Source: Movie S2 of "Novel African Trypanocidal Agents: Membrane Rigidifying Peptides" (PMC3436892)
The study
The authors add small hydrophobic peptides (SHP), derived from apolipoproteins, to African trypanosomes. They compare peptides of different sequence and charge, and test their effects on parasite survival, plasma membrane rigidity, surface protein mobility and cell motility.

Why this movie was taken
It is one of a set of example movies for the motility scoring; the others show untreated cells and cells given a modified version of this peptide. Here live bloodstream form Trypanosoma brucei brucei were given 40 µM SHP-3 and filmed about 30 s after addition. Cells were in HMI 9 medium with 10% fetal bovine serum at 37°C. It is a single panel of DIC transmitted light, with no fluorescent marker; light and dark shading is optical contrast. Magnification 63×, 100 ms acquisition time. The interval between frames is not stated, and there is no printed clock or scale bar. The file has 35 frames.

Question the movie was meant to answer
How does a bloodstream form trypanosome move shortly after SHP-3 is added?

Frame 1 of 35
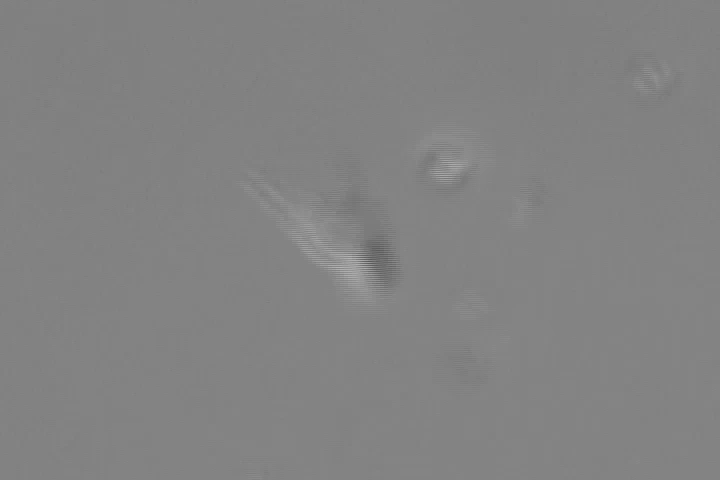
The cell in the centre is a bloodstream form trypanosome, a parasite driven by one flagellum that runs along its body. In this species the flagellum leaves a pocket near the posterior end, is laterally attached to the cell for most of its length, and ends in a free anterior tip. Dynein motors bend its axoneme, with the paraflagellar rod alongside, and waves travelling mainly from tip to base pull the cell flagellum-first. Because the flagellum is tethered to a body stiffened by subpellicular microtubules, each wave also twists the whole cell. Swimming also sweeps antibody-bound surface glycoprotein toward the pocket for uptake (PMC8377397).

SHP-3 was added about 30 s ago. A hydrophobic peptide could insert into the plasma membrane and change its stiffness, so the movie asks whether the beat, and the travel it produces, survive.

The parasite still has a thick body drawn out into a slender end, and has not visibly swollen or burst. Its doubled outline says nothing about beating: the passive particle beside it is doubled by the same amount in the same direction, so movement of the whole field explains it. One frame cannot show whether the flagellum is beating, and I cannot confidently tell which end is anterior.

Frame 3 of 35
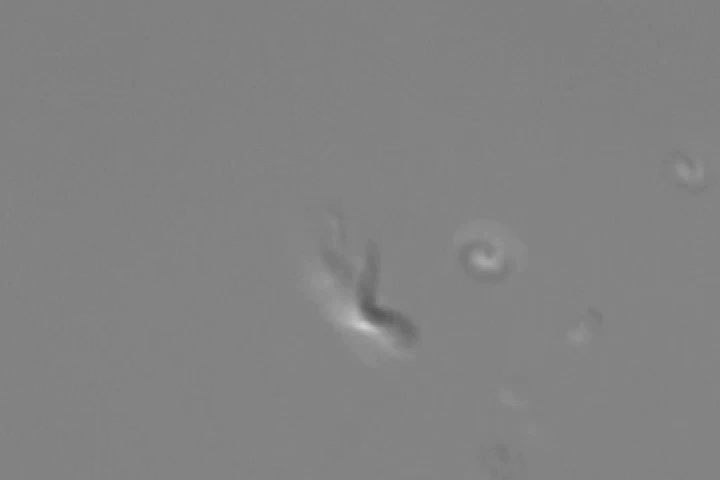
The parasite is still bending actively after SHP-3 addition, which argues against immediate paralysis. Its nearly straight body folds into a sharp bend with two slender arms on one side and the blunt end on the other. Passive drift could carry or turn a cell but would not readily refold it, so axonemal dyneins are probably still bending the flagellum and the attached body. The spur that appears at mid-length on the way is probably not a structure: the particles are doubled at that moment too, and the spur fits the blunt end seen a second time in an overlaid image.

The two arms come when the particles are sharp again, so field movement does not explain them. They may be one end caught at two positions, or the flagellar tip beside the body; a second flagellum in a dividing cell is also possible.

Bending is not yet travel. The surrounding particles shift together, as flow or stage movement would cause, so the cell's displacement cannot be read as swimming. Relative to them, it shifts only about a quarter of a body length, partly toward its slender end, and refolding and focus changes leave its propulsion uncertain.

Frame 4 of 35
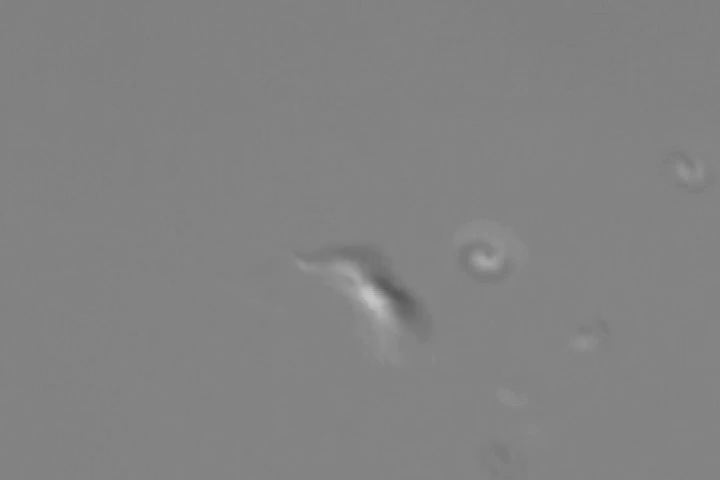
The parasite has reversed its curvature, which suggests that flagellar bending is still active. The sharp fold has opened, and the slender end now arches the opposite way, tapering to a fine tip. Elastic recoil of the subpellicular microtubule corset could straighten a fold but would not by itself bend it the other way. Axonemal dyneins have therefore probably driven a new bend, although a roll about the long axis could also flip the curvature in projection.

The neighbouring particles barely move this time, so flow or stage movement cannot explain the reshaping. The slender end swings much farther than the thick mid-body, which stays nearly in place: over this interval, bending yields little net travel.

Only one slender end is now clear, so the earlier two arms were more likely one end caught twice than a second flagellum, though overlap could hide one. Its fine taper suggests the anterior flagellar tip. The blunt end has a faint fan, perhaps from swinging during the exposure. Two frames cannot give beat frequency or wave direction.

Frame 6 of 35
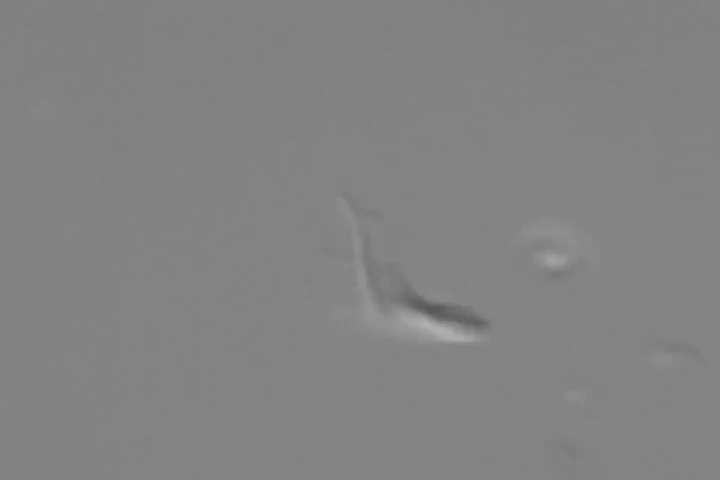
The parasite reverses its curvature again, so flagellar beating probably continues after SHP-3 addition. Its body first takes an S shape, with opposite bends along its length, as expected when a flagellar wave deforms the attached body. It then folds at mid-length, and the slender end swings through roughly a right angle. Simple recoil explains repeated reversal poorly, although rolling may contribute.

A faint second arm appears during the S shape, and afterward the slender end lies on that side. This fits one anterior end sweeping during the exposure. The blunt end sharpens and loses its fan, consistent with slower movement there.

The neighbouring particles first hold still, then shift together with the cell. Relative to them, the blunt end moves only a small fraction of a body length: the parasite bends strongly but gains little ground. The upward bend could have come from the tip or the base, so wave direction remains open, and with it whether inefficient tip-to-base waves or reversing waves explain the poor progress.

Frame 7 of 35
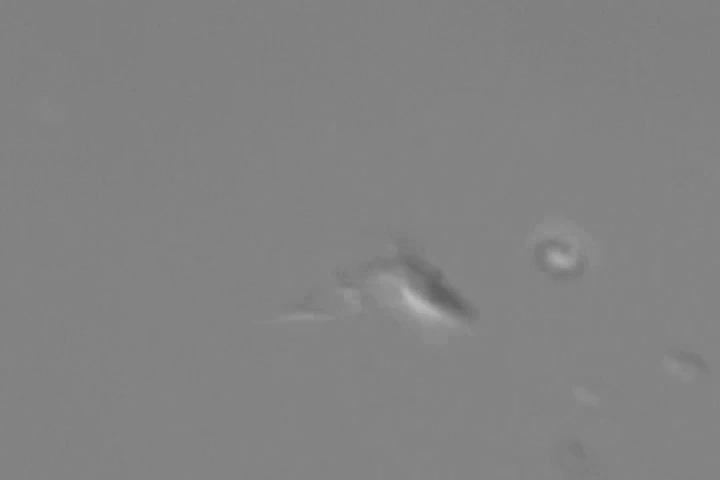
The parasite reverses its bend again, and the two halves of its body turn in opposite directions. The slender end swings from nearly perpendicular to the body to lie beyond it, while the thick half tilts the other way, turning a hollow fold into an arch. A freely swimming cell has almost no inertia and must balance its own torques, so counter-rotation is expected when axonemal dyneins bend the flagellum and attached body from within. Uniform drift would not do this, though rolling may still contribute.

The stretch between thick body and tip is faint, probably because it moved during the exposure or curves out of the focal plane.

The particles drift one way while the blunt end shifts the other, about a tenth of a body length toward the slender end. That would fit flagellum-first travel, but pivoting could produce it too. Any membrane change caused by SHP-3 has not yet stopped large bends; whether they add up to sustained swimming is unresolved.

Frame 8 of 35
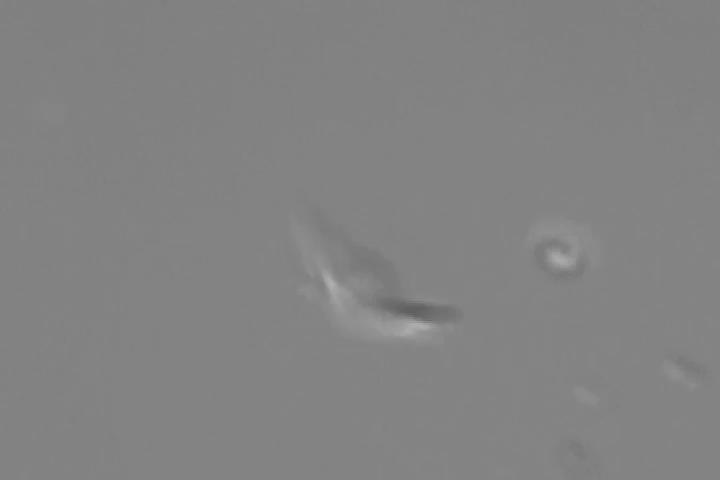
The parasite flips from an arch back to a deep cup, and its two halves counter-rotate in the opposite sense from last time. The slender end swings up by more than half a right angle, the thick half turns the other way by somewhat less, and the mid-body moves against both ends. Repeated reversal of this paired motion strengthens the case for dynein-driven bending of flagellum and body, though rolling could add to it.

Other studies report roughly 10–20 beats per second in bloodstream forms, so a 100 ms exposure should blur tip waves. The fairly clear thick half may therefore show a slower, whole-body bend. The faint veil inside the cup is probably body swept through that space or lying out of focus, rather than swelling.

Neighbouring particles stay nearly still while the blunt end shifts slightly toward the slender end. This shift is not passive drift, but refolding alone could draw the ends together, so propulsion remains unproven.

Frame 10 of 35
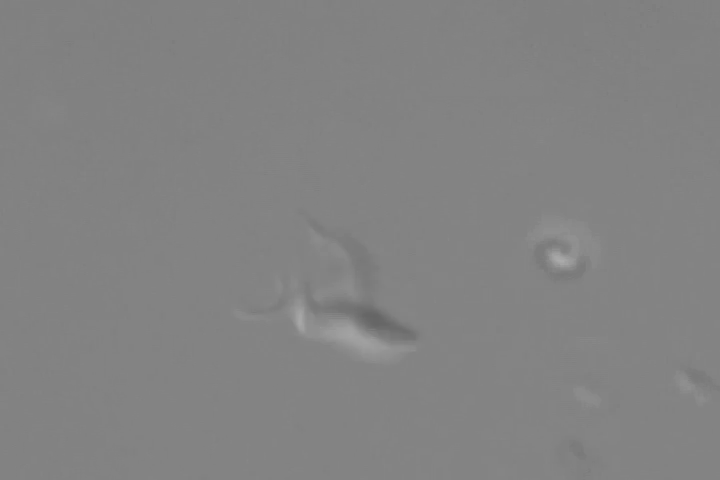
The parasite appears to make its clearest advance so far. Its blunt end moves by roughly a fifth to a quarter of a body length toward the slender end, in two similar steps, and the leading tip also reaches farther out. With both ends going the same way while the nearest particles hold still, folding alone is a weaker explanation, and flagellum-first propulsion a stronger one. One more distant particle shifts the opposite way, so local flow is not excluded.

The slender end first spreads into a straight arm and a curved one, then shows a fine hooked thread and a separate arched arm. The thread is thin enough to be the free flagellar tip, tightly bent by axonemal dyneins. A beating tip slows at each turning point, so one exposure could record both extremes, but blended video frames could also double it. Because two arms persist, a second flagellum deserves more weight than I gave it earlier.

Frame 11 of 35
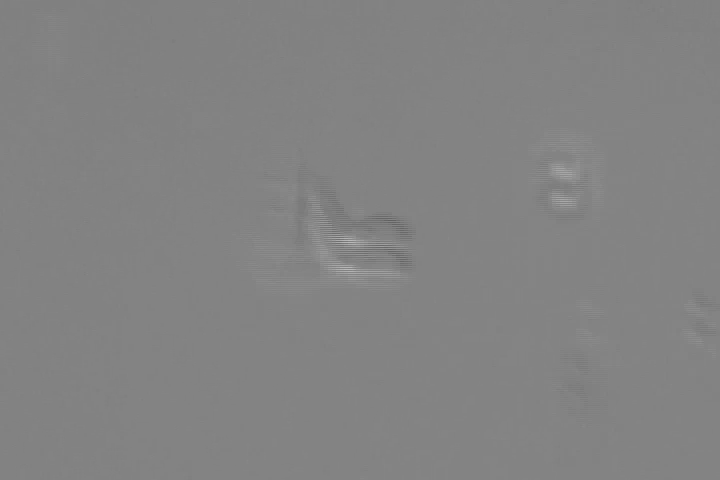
The parasite has bent again, but the shift that looks most like travel is not swimming. The cell and its neighbouring particles all move the same way by roughly half a body length, as flow or stage movement would carry them. Relative to the nearest particle, the blunt end moves only about a tenth of a body length, mostly sideways, so the advance seen last time is not clearly continued.

What belongs to the cell is its shape. The thick half turns to lie flatter with a slight arch at the blunt end, while the forward part rises steeply, giving opposite curvatures that fit dynein-driven bending spreading into the attached body, though rolling could contribute.

The separate arm from mid-body is gone and the hooked thread survives only as a faint veil, which slightly weakens the two-flagella reading. The doubled outline this time is no clue to beating, because the passive particle is doubled with the same spacing.

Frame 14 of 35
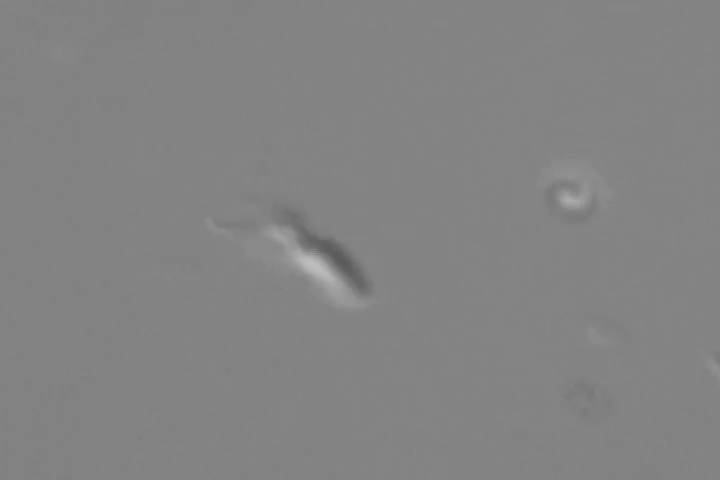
The parasite unfolds from a cup into a nearly straight rod. It first alternates between a shallow and a steep forward half. Part of that overlap is frame blending, since the particle is doubled too, but a uniform jump cannot give the arms different angles. Then, with the particles still, the thick half tilts, the slender end swings the other way, and the mid-body moves opposite to both. Passive recoil of the microtubule corset could contribute to this straightening, but dynein-driven bending better explains the repeated cycle.

Both ends also shift forward by roughly a fifth of a body length, but the thick mid-body advances little, so this is mostly redistribution of shape rather than clear travel.

A single fine thread now extends ahead of the body, probably the free anterior flagellar tip. That further weakens the two-flagella reading. Its sharpness suggests it was briefly slow, perhaps at a turning point. The notched flank would fit small bends along the attached flagellum or a twist. The thicker body probably reflects roll or focus, and swelling is not evident.

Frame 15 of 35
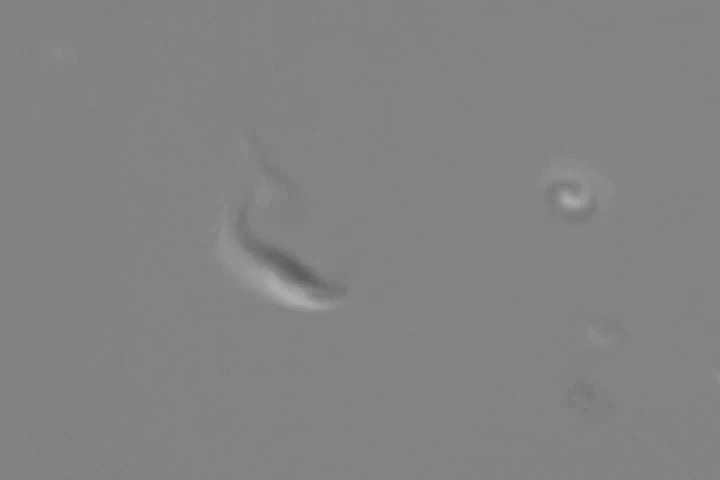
The parasite snaps from a nearly straight rod back into a deep cup, so the straight shape was a passing phase of the movement rather than the start of paralysis. The slender end swings through about a right angle while the thick half turns more modestly the other way and the mid-body moves to the outside of the bend. Elastic recoil cannot re-form a bend from a straight body, so dynein-driven bending is the better explanation, although rolling may contribute.

The fine forward thread has become a faint, slanted streak above the cup. It may be the anterior tip carrying a tighter bend of its own, or several tip positions blended together.

The notched flank is now smooth and the body slimmer, as expected if bending, twist or focus caused those features rather than swelling or lasting membrane damage.

The particles hold still while the blunt end shifts forward by roughly a tenth of a body length. The mid-body moves largely sideways, so this could be a small advance or simply folding.

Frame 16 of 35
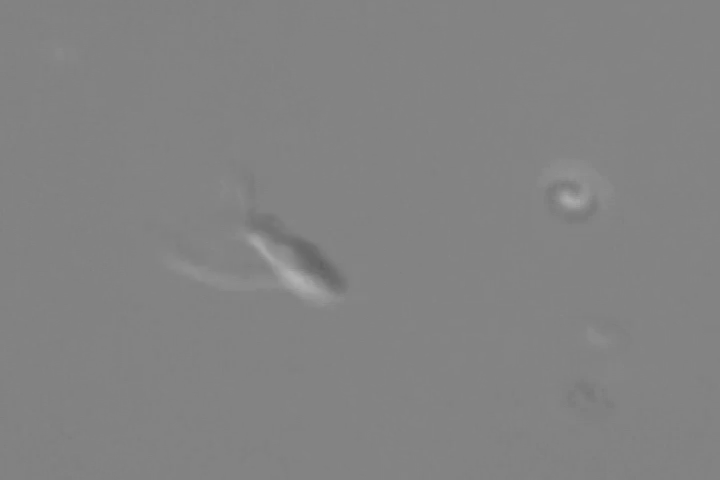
The parasite opens the cup again but gains no ground: its blunt end stays almost where it was while the particles hold still, so the small shift seen last time was not continued.

The thick half straightens into a short, broad spindle, and the slender end is no longer sharp. A faint streak rises from the front of the spindle and a faint curved arm leaves its flank. The forward body has probably swept between steep and shallow positions during the exposure, as dynein-driven bending would cause, although frame blending could contribute. The arm joins well behind the spindle's front, so tip motion alone does not explain it; the body must have pivoted too, or a second flagellum is present, which keeps that possibility open.

The broad, notched body resembles the earlier straight phase. Its return after a slim phase fits cyclic twisting, foreshortening or focus better than progressive swelling from SHP-3. Bending continues, but this interval shows no productive swimming.

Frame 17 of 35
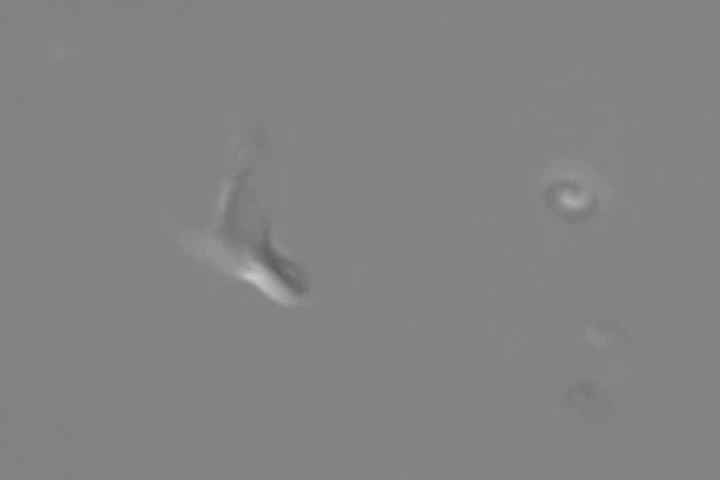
The parasite makes one of its larger forward shifts while folding again. Its blunt end moves by roughly a fifth of a body length toward the slender end while the particles hold still, ending the stall seen last time. The thick half keeps nearly the same tilt, so it has been carried along rather than merely pivoted. The faint leading streak also reaches farther out, although in a different direction. Flagellum-first propulsion fits this, but folding could still draw the blunt end inward, and it will count as swimming only if the ground is kept.

The forward half now shows a steep arm and a broad, shallow one, joined by a faint veil. Dynein-driven bending probably swept the body between these positions during the exposure; blended frames could add to the overlap. The shallow arm was slender and curved before and is now a wide smear in line with the thick half, which fits swept body better than a second flagellum. The spindle's breadth has not persisted, again arguing against progressive swelling.

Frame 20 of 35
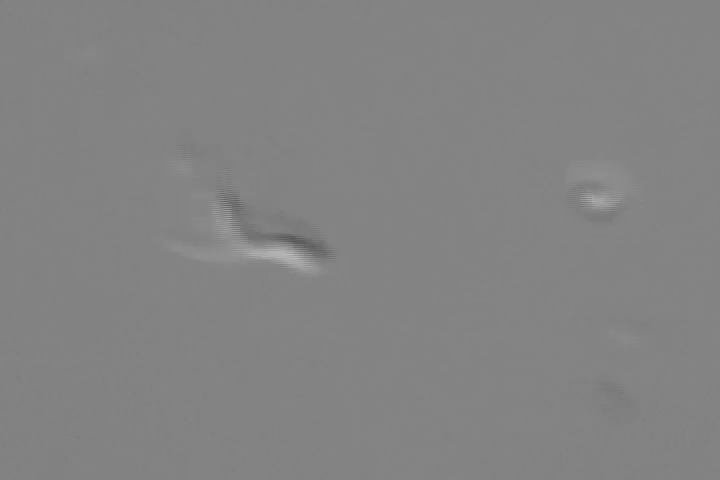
The parasite keeps the ground it gained last time, which makes that shift more likely swimming than temporary folding. Its blunt end first wavers around one place while the particles stay still. The whole field then drifts toward the blunt-end side. Relative to the particles, the blunt end finishes about a sixth of a body length away, mostly sideways as the thick half swings flatter, so pivoting accounts for much of that step. The bend at mid-body and the leading streak also lie farther toward the slender side, which fits weak flagellum-first propulsion.

Along the way, the forward body splits into two steep arms, then into a wide Y with a fork at the shallow arm's tip, while the blunt half fans out. The particles are still sharp then, so stage movement cannot explain the fan; dynein-driven bending probably swings both halves between positions captured in one exposure or blended frame. The fork could be one flagellar tip caught twice, though a second flagellum remains possible. The latest doubling is less informative, because the particle is combed too.

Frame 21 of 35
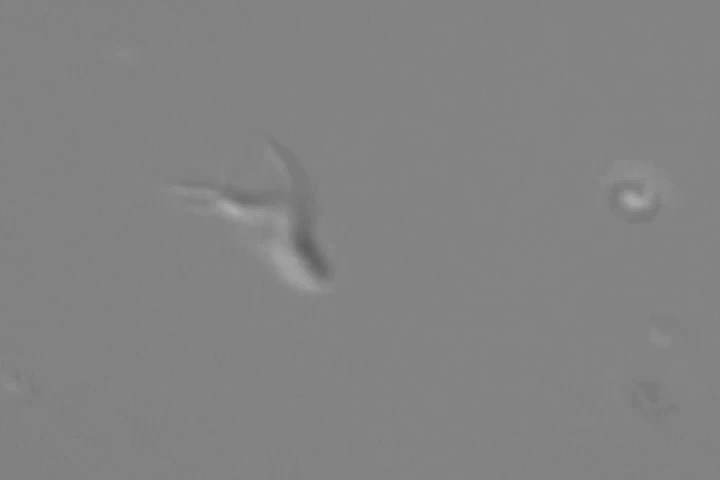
The parasite folds again and appears to gain some ground, because its blunt end resists the field's drift. All the particles move about a fifth of a body length toward the blunt-end side, yet the blunt end barely shifts that way. Relative to them it moves about a quarter of a body length, partly toward the slender side. The bend at mid-body, however, moves mostly sideways while the thick half steepens by roughly half a right angle. Pivoting during dynein-driven bending therefore explains much of the gain, and flagellum-first swimming only part of it.

The forward body shows two tapering arms, one steep and curved, the other shallow with a forked tip. The particles are no longer combed, so field movement did not create them. One body caught in two positions still fits, since the thick half is also broadened. But a trypanosome cleaving from its anterior end would likewise make a Y, so division remains possible. The earlier single-arm phases count against it.

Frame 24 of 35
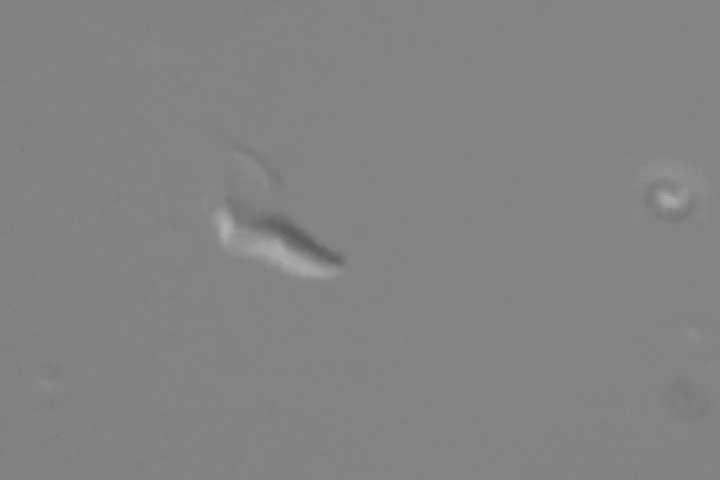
The parasite passes through another full reversal of bending, so dynein-driven flagellar beating probably still continues. From the Y shape, the forward body first rises steeply, then arches down so that the body is hollow on the opposite side, and finally turns up again at the front while the thick half lies flatter. Field movement doubles the outline during the arch, but a uniform shift cannot reverse curvature; rolling could still contribute.

The particles then move about a fifth of a body length toward the blunt-end side, while the blunt end follows less than half as far. Relative to them, it gains slightly more than a tenth of a body length toward the slender side. That fits slow flagellum-first swimming, although unequal local flow or folding remains possible.

A faint curved thread now lies apart from the upturned front. It may be the anterior flagellum looping through the focal plane, an earlier position blended in, or a second flagellum, so division is still unresolved. The broad, notched flank has returned, again favouring twist or focus over progressive swelling.

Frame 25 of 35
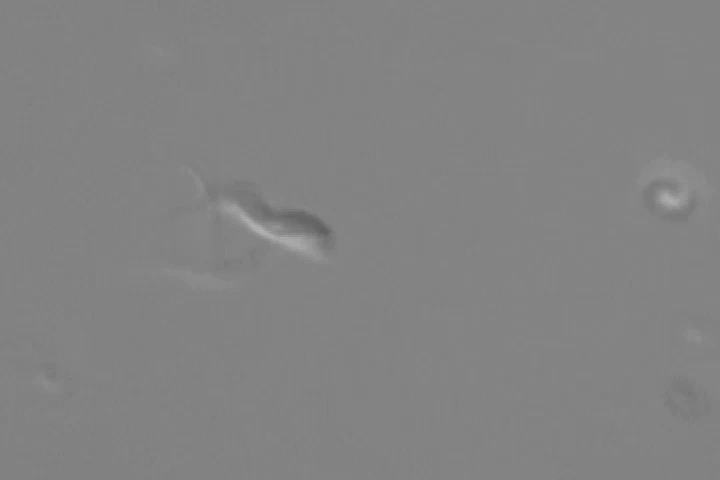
The parasite's faint forward arm switches from one side of the body to the other, and the thick body shifts the opposite way, as expected if dynein-driven bending swings a long, thin lever from a cell with almost no inertia. The arched thread seen beside the upturned front has gone, and a weak, broad arm now lies off the opposite flank. Meanwhile the body moves sideways by roughly a tenth of its length, keeping nearly the same tilt. The particles hold still and stay sharp, so drift explains neither change.

A fine thread also projects from the front. It and the weak arm may be one forward body caught at two positions, but a second flagellum remains possible.

The blunt end moves only slightly toward the slender side, so this is mainly a lateral recoil, adding little to the earlier forward gain. The body now has a waist between two humps, while its other edge is smoothly curved. Twist, or a bend along the attached flagellum, fits this better than uniform swelling from SHP-3.

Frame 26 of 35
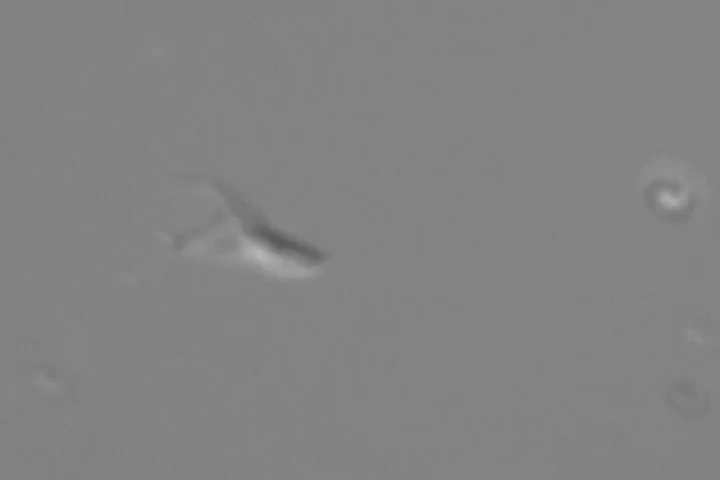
The parasite swings sideways again, largely undoing the lateral recoil seen last time. Its mid-body moves by roughly a seventh of a body length back toward the side where the weak arm lay, and the blunt end moves somewhat less, while the particles hold still. Dynein-driven bending would produce this rocking: with almost no inertia, a trypanosome that swings its forward body one way and then back shifts its thick half to and fro with little net gain. Here the blunt end advances only slightly toward the slender side.

The weak arm, detached before, now joins the thick half as a broad, tapering smear, making a Y with a steeper arm. The steep arm lies close to where the front of the body was last time, so it may be an earlier position caught in the exposure or blended in. That favours one sweeping body, though a second flagellum is not excluded.

The waist and humps have gone again, supporting a passing bend or twist rather than lasting damage from SHP-3.

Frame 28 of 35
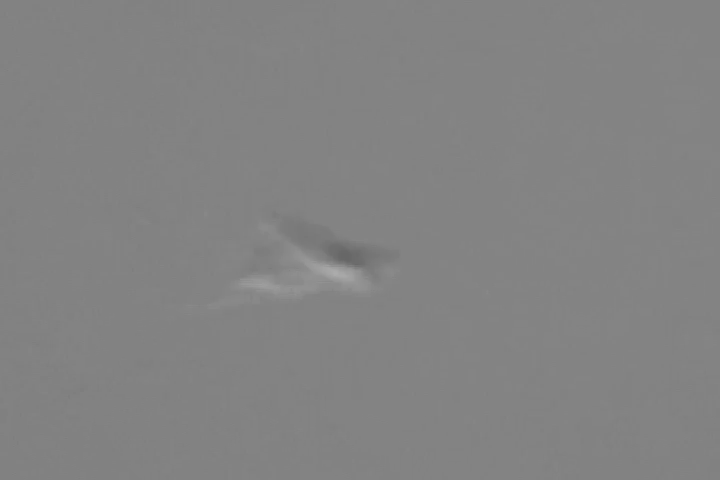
The parasite rocks through another bend, so flagellar beating probably continues, but this interval adds little firm evidence of travel. The Y first resolves into one slim, continuous cup: the thick half tilts the opposite way and the forward body rises away from it. The particles hold still, so dynein-driven bending explains this better than drift, with rolling possible. The blunt end moves about a seventh of a body length toward the slender side, though much of that could be pivoting. With only a short spur under the bend, the single body weakens the two-flagella reading.

The parasite then becomes a broad Y again, with a steep arm and a low arm tapering to a fine thread. The cell jumps about half a body length toward its blunt-end side and every reference particle disappears, probably through stage movement with refocusing, or a cut. That jump cannot be read as backward swimming. Field movement may also have doubled the blunt end, but a uniform shift alone would not give the two arms different angles.

